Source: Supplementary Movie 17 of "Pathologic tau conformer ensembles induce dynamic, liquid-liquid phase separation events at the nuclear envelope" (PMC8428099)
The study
The authors seed HEK293-derived cells expressing a mutant human tau repeat domain fused to YFP with brain extract from aged tau-P301L transgenic mice, and test what the tau assemblies do to the cells. ES1 is a single-cell clone from seeded cells that carries tau inclusions.

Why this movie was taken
It is the ES1 half of a photobleaching test of nuclear transport; a companion movie shows unseeded reporter cells. Cells were transiently transfected with a plasmid encoding GFP with a nuclear export signal and RFP with a nuclear localization signal. Cells with the normal separated pattern (RFP in the nucleus) were chosen. Only RFP is shown, in magenta; tau-YFP and GFP are not displayed. Five reference images were taken, then RFP was bleached repeatedly across the whole field and imaging continued. Single panel, confocal, one frame per 10 min; clock in h:min, 00:00 to 06:30. Scale bar 10 µm.

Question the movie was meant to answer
After bleaching, does nuclear RFP signal return in ES1 cells, and if so how fast and how far?

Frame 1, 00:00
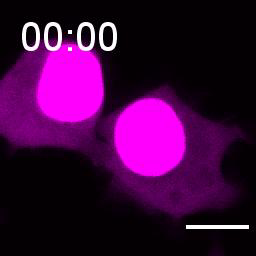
These two neighbouring ES1 cells are holding a steep nuclear gradient of RFP-NLS, so before the bleach they have the normal separated pattern for which they were chosen. Both nuclei, about 11-12 µm across, are filled with reporter to a sharp nuclear border, while the cytoplasm holds only a dim, diffuse pool. The nuclear signal is clipped at the display maximum, so the true ratio is steeper than it looks and modest nuclear changes would be hidden.

Ribosomes in the cytoplasm make RFP-NLS. Importins normally bind its localization signal and carry it through nuclear pores, and RanGTP releases it inside. The faint cytoplasmic pool is probably new protein awaiting import plus some that has leaked back out. The tau inclusions are not displayed; small dim spots in the cytoplasm could be vesicles or inclusions that exclude RFP.

Bleaching the whole field should destroy fluorescence in both compartments, leaving little bright cytoplasmic reserve to import. Nuclear recovery will therefore depend on translation, chromophore maturation and import together. A slow return alone would not prove a pore defect; new RFP accumulating in the cytoplasm while the nucleus stayed dark would point more directly to import. The gradient now shows past accumulation, not the current import rate.

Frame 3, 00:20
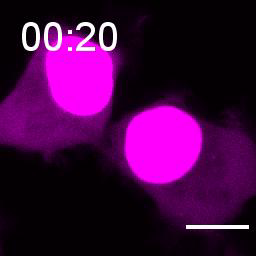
Both ES1 cells are still keeping RFP-NLS concentrated in their nuclei while they move and change shape. The bleach has not yet happened, so these frames add to the reference baseline. The cytoplasmic pool stays dim and does not visibly rise, and the nuclear borders stay sharp, so these envelopes still hold the reporter in as the nuclei deform. Clipping still hides any modest nuclear gain or loss.

The right-hand cell spreads its far side outward, filling the notch in its margin, and draws in cytoplasm on the side facing its neighbour. Its nucleus becomes angular by 00:10 and rounder by 00:20. The two nuclei end about 2 µm farther apart, mostly in the second ten minutes; stage drift cannot explain this separation. Actin-driven protrusion and actomyosin pulling on the nuclei are probably responsible. Such movement can change the optical section through each cell, so later recovery should be judged by following each nucleus, not a fixed spot.

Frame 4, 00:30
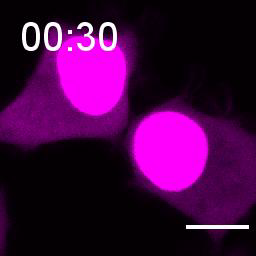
Both ES1 cells are still holding RFP-NLS in their nuclei. This is the fourth pre-bleach image, so the steady separation is still baseline and says nothing about the import rate. The dim cytoplasmic pools do not visibly brighten, so neither nucleus shows a gross leak as its cell remodels.

The left-hand cell moves its body toward its neighbour: its nucleus shifts about 2 µm and tapers into an egg shape, while a fuller corner of cytoplasm forms beside it and the cell's lower margin draws in to a smooth arc. The right-hand cell straightens its lower edge and tapers to a point, probably where actomyosin tension pulls between adhesions. Its nucleus shifts about 1.5 µm in a partly different direction, so the nuclei stay about the same distance apart. Another cell's edge also appears at the field margin, so some of the shared shift could be stage drift, but drift cannot explain the shape changes.

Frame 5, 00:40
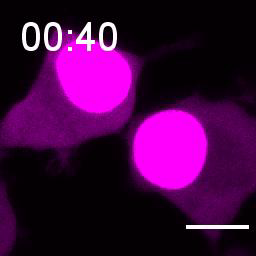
Both ES1 cells keep RFP-NLS in their nuclei through the fifth and last planned reference image, so the pre-bleach baseline ends with separation intact. Neither cytoplasm clearly brightens, and the clipped nuclei still cannot report small gains or losses.

The left-hand cell keeps remodelling. Its nucleus relaxes from an egg shape toward a rounder one and bulges about 1 µm toward the cell's upper corner, where a faint thin process now reaches roughly 9 µm outward. A small, ruffled protrusion appears below the cell, while the corner facing its neighbour rounds off. Actin probably drives the protrusions, and shifting cytoskeletal tension probably reshapes the nucleus; the thin process could instead be a retraction fibre.

The right-hand cell spreads its upper margin, but its nucleus barely moves. Meanwhile the cell at the field margin comes in another 1.5 µm or so. With that nucleus nearly still, drift is a poor explanation for this advance, so the third cell is probably migrating or spreading.

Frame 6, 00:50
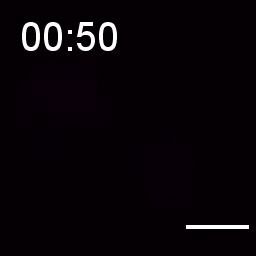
The bleach has now destroyed nearly all RFP fluorescence in both ES1 cells, which resets the assay to its starting point. Nuclei, cytoplasm and the third cell at the margin all go dark between two frames. Export or degradation would not be expected to empty every compartment of every cell so completely in ten minutes, so this loss is photochemical and says nothing about transport.

Light damages the chromophore but generally leaves the protein in place, so the nuclei probably still hold most of their RFP-NLS, now invisible. A barely detectable haze remains roughly where the two cell bodies lay, too weak to assign to nucleus or cytoplasm. It could be unbleached residue or the first newly matured RFP.

Any sustained return should come mainly from new synthesis, maturation and import, although some RFPs also recover partly from reversible dark states. The cells' shape and health cannot be judged now, and repeated bleaching may itself have stressed them.

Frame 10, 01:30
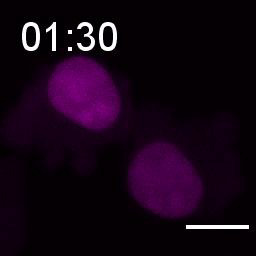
Both ES1 cells are refilling their nuclei with fluorescent RFP-NLS. By 01:00 each nucleus already outshines its cytoplasm about fourfold, and both brighten with every frame to 01:30 without a plateau. The left-hand nucleus gains about 1.5 times as fast, probably because that cell makes more reporter, though faster import is possible.

The cytoplasm becomes only faintly visible, so newly fluorescent protein is not piling up outside. This argues against a severe import block and fits importins clearing RFP-NLS about as fast as it is made. One source needs adding to my earlier account: immature RFP already in the nucleus could have escaped bleaching and matured there without further import. A rise sustained over 40 minutes makes fast dark-state recovery alone unlikely. Clipping of the baseline hides what fraction has returned.

Both cells show irregular, lobed margins as their cytoplasm comes back into view, clearest at 01:20–01:30: the left-hand cell has blunt protrusions below it and its neighbour is lobed on its far side. Light stress from the bleach or ordinary cortical activity could cause this. The left-hand nucleus changes from a wedge to an oval and shifts about 2 µm toward its neighbour.

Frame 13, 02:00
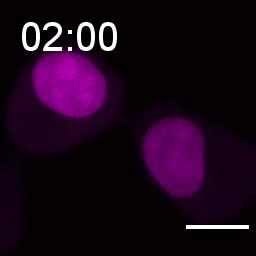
Both ES1 cells continue to accumulate fluorescent RFP-NLS in their nuclei, with no plateau 70 minutes after the bleached frame. The left-hand nucleus stays brighter, but its neighbour is also clearly gaining, while both cytoplasms remain dim. Production, maturation and nuclear import or retention are therefore still outpacing loss. The longer the rise lasts, the less likely it is to come only from immature RFP already in the nucleus.

Inside the left-hand nucleus, RFP-NLS now concentrates in a few broad patches, probably nucleoli; in a ribosomal protein, a cluster of basic residues both binds RNA and drives nucleolar accumulation (PMC2668802), and basic localization signals could act similarly. Their arrangement changes between frames, so the nucleus may be rotating or crossing the optical section at different levels.

Both cells lose their lobes by 01:40 and keep smooth margins to 02:00, so the ragged state was temporary. The right-hand cell spreads its far side outward as its nucleus narrows and moves almost 4 µm; that narrowing could slightly concentrate the reporter. Sustained movement and recovered outlines argue against gross bleach damage.

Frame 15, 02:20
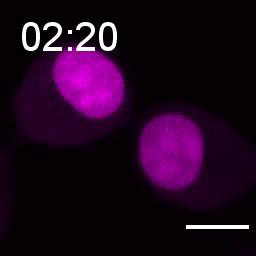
Both ES1 cells show brighter nuclear RFP-NLS 90 minutes after the bleached frame, but nearly all of this interval's gain is one step between 02:00 and 02:10. In those ten minutes both nuclei brighten by about 25–30%, roughly three times the preceding gain, and cytoplasm and the third cell brighten slightly too. Two cells would hardly accelerate import together for one frame, so a changed optical section or illumination probably contributes. The nuclei change little in the next ten minutes, too short to call a plateau. The left-hand cytoplasm stays far dimmer than its nucleus, as expected if synthesis feeds a small pool that importins keep clearing.

The left-hand nucleus still concentrates RFP-NLS in patches, which stand out more and merge or separate between frames, and the right-hand nucleus shows fainter ones. Nucleolar binding remains likely but unproven without a marker.

The left-hand cell pushes out blunt lobes again by 02:10, when its neighbour's margin is also uneven, and both are smooth by 02:20. These protrusions therefore recur, probably through alternating actin-driven extension and actomyosin contraction. The left-hand nucleus moves about 3 µm toward its neighbour, mostly before 02:10, while the neighbour's tapered nucleus rounds up afterward.

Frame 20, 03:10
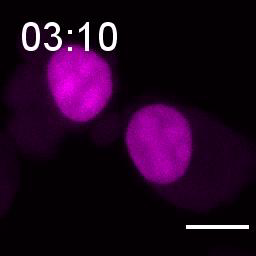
The right-hand ES1 nucleus is still gaining RFP-NLS, but more slowly than in the first hour after the bleach: it brightens a little with almost every frame, about 10% in all, so 02:20 was not a final plateau for that cell. The left-hand nucleus rises only about 3%, by 02:30, then levels off below the display limit in most of its area. Loss, leakage or photobleaching during imaging may now offset its supply. Both cytoplasms stay dim, still without the build-up a severe import block should produce.

The left-hand cell keeps a smooth margin until 02:50, then by 03:00 swells out a round lobe about 7 µm wide. By 03:10 that lobe has gone, while a smaller one lies beside its neighbour and the opposite margin is lobed. These look like blebs, so I would revise my actin-driven explanation: cortical contraction probably pushes cytoplasm out where the membrane detaches. In other cells a bleb takes only 1–2 minutes to retract (PMC4632591), so successive frames probably catch different blebs during one active spell. Light stress or early apoptosis is possible, but the nucleus neither condenses nor leaks reporter.

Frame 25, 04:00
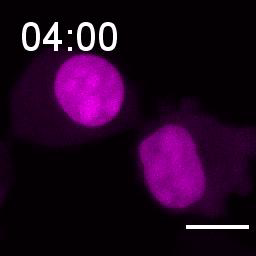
Both ES1 nuclei are now near a steady level of RFP-NLS. Across 50 minutes neither gains clearly beyond frame-to-frame variation, so new import is probably roughly balanced by degradation, leakage and imaging bleach. The recovery looks incomplete: most of each nucleus stays below the display limit that clipped it before the bleach, assuming unchanged settings. The left-hand cytoplasm stays flat, so falling reporter supply explains that plateau better than an import block does.

The right-hand cytoplasm instead brightens by about a third, mostly from 03:40, while its nucleus stays level, so its nucleus-to-cytoplasm ratio falls from about six to just over four. The rise accompanies contraction of the cell, so thicker cytoplasm in the optical section is likely; a brief slip in import or retention cannot be excluded. This cell begins lobing at 03:50 and is ragged by 04:00, while its nucleus elongates, turns angular and shifts about 3 µm. Cortical contraction is probably squeezing it; its sharp nuclear border shows no gross rupture.

The left-hand nucleus resolves its RFP-NLS into several compact patches by 03:30, as nucleoli would appear, though they blur and rearrange afterward. That cell has withdrawn its blebs by 03:20 and, apart from a faint extension at 03:40–03:50, keeps a smooth outline, which makes early apoptosis there less likely.

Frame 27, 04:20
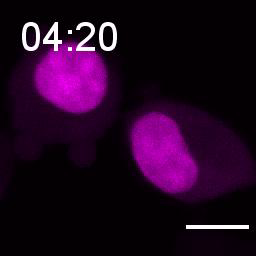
The right-hand ES1 nucleus brightens by about 10% from 04:00 to 04:20, while the left-hand nucleus holds its level. The right-hand nucleus also narrows and its section shrinks by several percent, so compaction could account for much of that gain. Its cytoplasm stays at its recently raised level, still several times dimmer than the nucleus, and retention survives marked nuclear deformation.

The right-hand cell ends its ragged episode: by 04:10 it has withdrawn most of its lobes, and by 04:20 its far side spreads into a smooth taper. The cytoplasm stays bright although the lobes are gone, so the lobes alone did not cause its rise. The nucleus bends into a bean shape, indented on the side facing most of the cytoplasm, then partly relaxes. Cytoskeletal tension or a perinuclear mass, possibly an undisplayed tau inclusion, could press there.

The left-hand cell now blebs instead, with two lower lobes by 04:10 and smaller ones at 04:20. This reversible lobing in both cells fits recurrent cortical contraction better than apoptosis. Its nucleus moves about 3.5 µm away from its neighbour, and the RFP-NLS patches rearrange again, consistent with nuclear rotation or a changing optical section.

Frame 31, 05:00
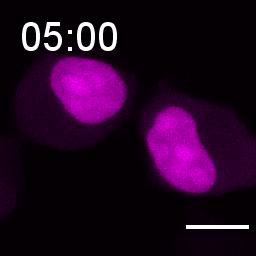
The right-hand ES1 nucleus is still gaining RFP-NLS slowly. By 05:00 it is about 11% brighter than at 04:20 and now equals its neighbour, so my "steady" level at 04:00 looks premature for this cell. Its section is no smaller, so compaction in the plane does not explain the rise, although a changing optical section could contribute. The left-hand nucleus makes no gain and may have slipped by a few percent. Both cytoplasms stay dim, so import and retention still keep pace with supply. The RFP-NLS patches in the right-hand nucleus also become more distinct, as nucleolar binding would produce.

The left-hand cell shows its lower lobes at 04:30, one bleb about 8 µm wide at 04:40, a smaller one at 04:50 and a smooth margin by 05:00. This is another spell of probable cortical contraction and recovery, though ten-minute frames cannot show whether they are the same bleb. Its nucleus stays intact as it elongates and then turns angular.

The right-hand nucleus largely loses its indentation by 04:50, then bends again on the same side. Recurrence there favours a lasting perinuclear mass, perhaps the centrosome region or an undisplayed tau inclusion, though cytoskeletal tension remains possible.

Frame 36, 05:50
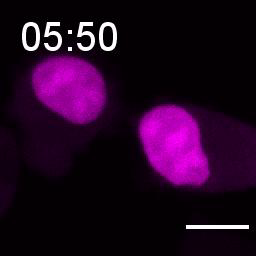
The right-hand ES1 nucleus is still accumulating RFP-NLS five hours after the bleached frame, up about 12% since 05:00, and is now clearly brighter than its neighbour, reversing their early order. The left-hand nucleus instead dims by about 6%. The cells therefore probably differ in reporter supply or loss, and the early lead need not mean faster import. The right-hand nucleus changes shape, but its section area does not shrink, so compaction in the plane does not explain its rise; a changed optical section could contribute. Neither cytoplasm builds up reporter, so import still keeps pace.

The right-hand nucleus keeps its old indentation, but a sharp notch opens on the opposite side at 05:20 and largely smooths by 05:30; by 05:50 the lower end is narrow and knobbed. This weakens my idea of a single mass pressing on one side: a cytoskeletal constriction or a lamina fold could explain both.

The left-hand cell stays smooth until 05:30, then has a narrow lobe at 05:40 and one about 7 µm wide at 05:50, probably renewed blebbing. Its nucleus moves about 4 µm away from its neighbour after 05:20, with its border intact.

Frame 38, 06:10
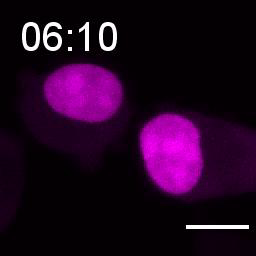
The right-hand ES1 nucleus still holds more RFP-NLS than its neighbour and may be gaining slightly, while the left-hand nucleus shows no gain. Twenty minutes is too short to separate a small rise from a changed optical section. Both cytoplasms remain far dimmer than the nuclei, so import and retention continue to keep pace with supply.

The right-hand nucleus loses its knobbed end by 06:00 and becomes a smooth oval by 06:10, with only a shallow indentation left facing the bulk of the cytoplasm. That rapid recovery favours a temporary cytoskeletal squeeze, released as the elastic lamina and chromatin rebound, over a fixed lamina fold. The reporter does not spill out as the shape recovers.

The left-hand cell withdraws its large lobe. By 06:00 its lower margin is broad and lobed, and by 06:10 it is a smooth arc with one small lobe farther toward its neighbour, so cortical blebbing probably continues at shifting sites. Its nucleus changes from a wedge to an oval and moves about 2 µm toward its neighbour.

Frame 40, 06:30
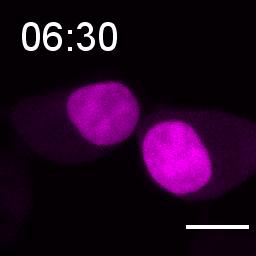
Both ES1 cells end the movie with RFP-NLS refilled into and retained by their nuclei, each about six times brighter than its dim cytoplasm. Import therefore remains functional nearly six hours after the bleached frame. The right-hand nucleus is the brightest it has been since the bleach, and its patches approach the display limit. The left-hand nucleus dims by about 7% in these twenty minutes and its section also shrinks, ending about a fifth below its level at 03:30. Its cytoplasm does not brighten, so the reporter is not spilling out; loss or imaging bleach outrunning supply, or a section passing nearer the edge of the nucleus, is more likely. Most of the left-hand recovery came within about 90 minutes, whereas its neighbour rose for hours, probably reflecting different reporter supply. Clipped baselines prevent a percentage recovery, and two cells chosen for normal separation cannot by themselves show whether ES1 import is slowed.

The left-hand cell withdraws its last lobe by 06:20. Its nucleus moves about 4–5 µm toward its neighbour, mostly in those ten minutes, leaving most cytoplasm behind it, probably by cytoskeletal pulling. The right-hand nucleus bends inward again by 06:20, then rounds to a smooth egg, further support for transient squeezing with elastic rebound.

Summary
These ES1 cells make RFP-NLS in the cytoplasm; importins normally carry it through nuclear pores, and RanGTP releases it inside. From 00:00 to 00:40 both nuclei held RFP far above a dim cytoplasmic pool. By 00:50 bleaching had removed nearly all fluorescence from both compartments, probably leaving dark protein in place, so recovery had to come mainly from new synthesis, maturation and import.

By 01:00 each nucleus already outshone its cytoplasm about fourfold. The left-hand nucleus made most of its gain by about 02:20, levelled off, then dimmed by about a fifth from 03:30 to 06:30. Its neighbour started more slowly, paused near 03:10–04:00, rose for hours, drew level by 05:00 and was clearly brighter by 05:50. RFP never piled up in either cytoplasm, although the right-hand cytoplasm rose by about a third near 04:00. Nuclear signal usually ran five to six times cytoplasmic signal, so import and retention kept pace with supply.

Meanwhile both cells had lobed margins at 01:20–01:30 and were smooth by 01:40. The left-hand cell lobed repeatedly afterward, its neighbour had a ragged episode near 04:00, and the right-hand nucleus bent and rebounded. Neither nucleus visibly ruptured.

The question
Yes, nuclear RFP returns, but the movie only partly answers how fast and how far. Signal is back within ten minutes of the bleached frame (00:50 to 01:00). The left-hand nucleus reaches half of its own highest post-bleach level after about 40 minutes and nears its plateau around 02:20; its neighbour takes about 70 minutes to half and is still near its maximum, perhaps rising, at 06:30. One step at 02:10, shared by both nuclei, probably includes an optical change, so these times are approximate. Recovery looks incomplete: most of each nucleus stays below the display limit it exceeded at 00:00, assuming unchanged settings, but that clipping prevents a percentage. The unclipped cytoplasm regains only about a quarter of its baseline in the left-hand cell and half in its neighbour, suggesting that total fluorescent reporter, not import alone, limits recovery.

In the companion movie, two unseeded cells also refill their nuclei. They take roughly 60–75 minutes to reach half of their own final level, stay much dimmer, and reach a post-bleach nucleus-to-cytoplasm ratio of only about 2.5–3. Nothing here therefore shows slower import in ES1. With two cells per movie, selected for normal separation, and with expression and display settings that may differ, the comparison cannot show that ES1 import is normal or faster either.

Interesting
1. The left-hand cell lobes and smooths repeatedly (for example 03:00–03:20 and 04:10–05:00), and both cells are lobed at 01:20–01:30 and uneven at 02:10. This probably reflects cortical contraction and blebbing, caused by tau inclusions, light stress or ordinary HEK behaviour. The two unseeded companion cells keep mostly smooth outlines after the same kind of bleach, which weakly favours a cause beyond bleaching alone, though they are too dim to judge early. Blebs elsewhere retract in 1–2 minutes (PMC4632591), so ten-minute frames show active spells, not single blebs. Compare more unseeded and unbleached cells, image actin and membrane faster, and inhibit ROCK or myosin II.

2. The right-hand nucleus bends (04:10–05:00), knobs by 05:50, and is oval by 06:10. Transient cytoskeletal squeezing with elastic rebound is likely; a role for tau inclusions is a guess. In neurons with MAPT mutations, microtubules deform the nuclear membrane and impair transport (PMC6335264), so they are a candidate here. Show tau-YFP with lamin and microtubule markers, take z-stacks, and perturb actomyosin or microtubules.

3. Returning RFP-NLS forms nuclear patches, such as those in the left-hand nucleus at 02:20 and its neighbour at 05:00. Nucleolar binding is moderately likely, and could slow reporter exit and exaggerate apparent retention. Clipping would have hidden patches before the bleach. Test with a nucleolar marker, a mutated localization signal, and spot bleaching inside the nucleus.

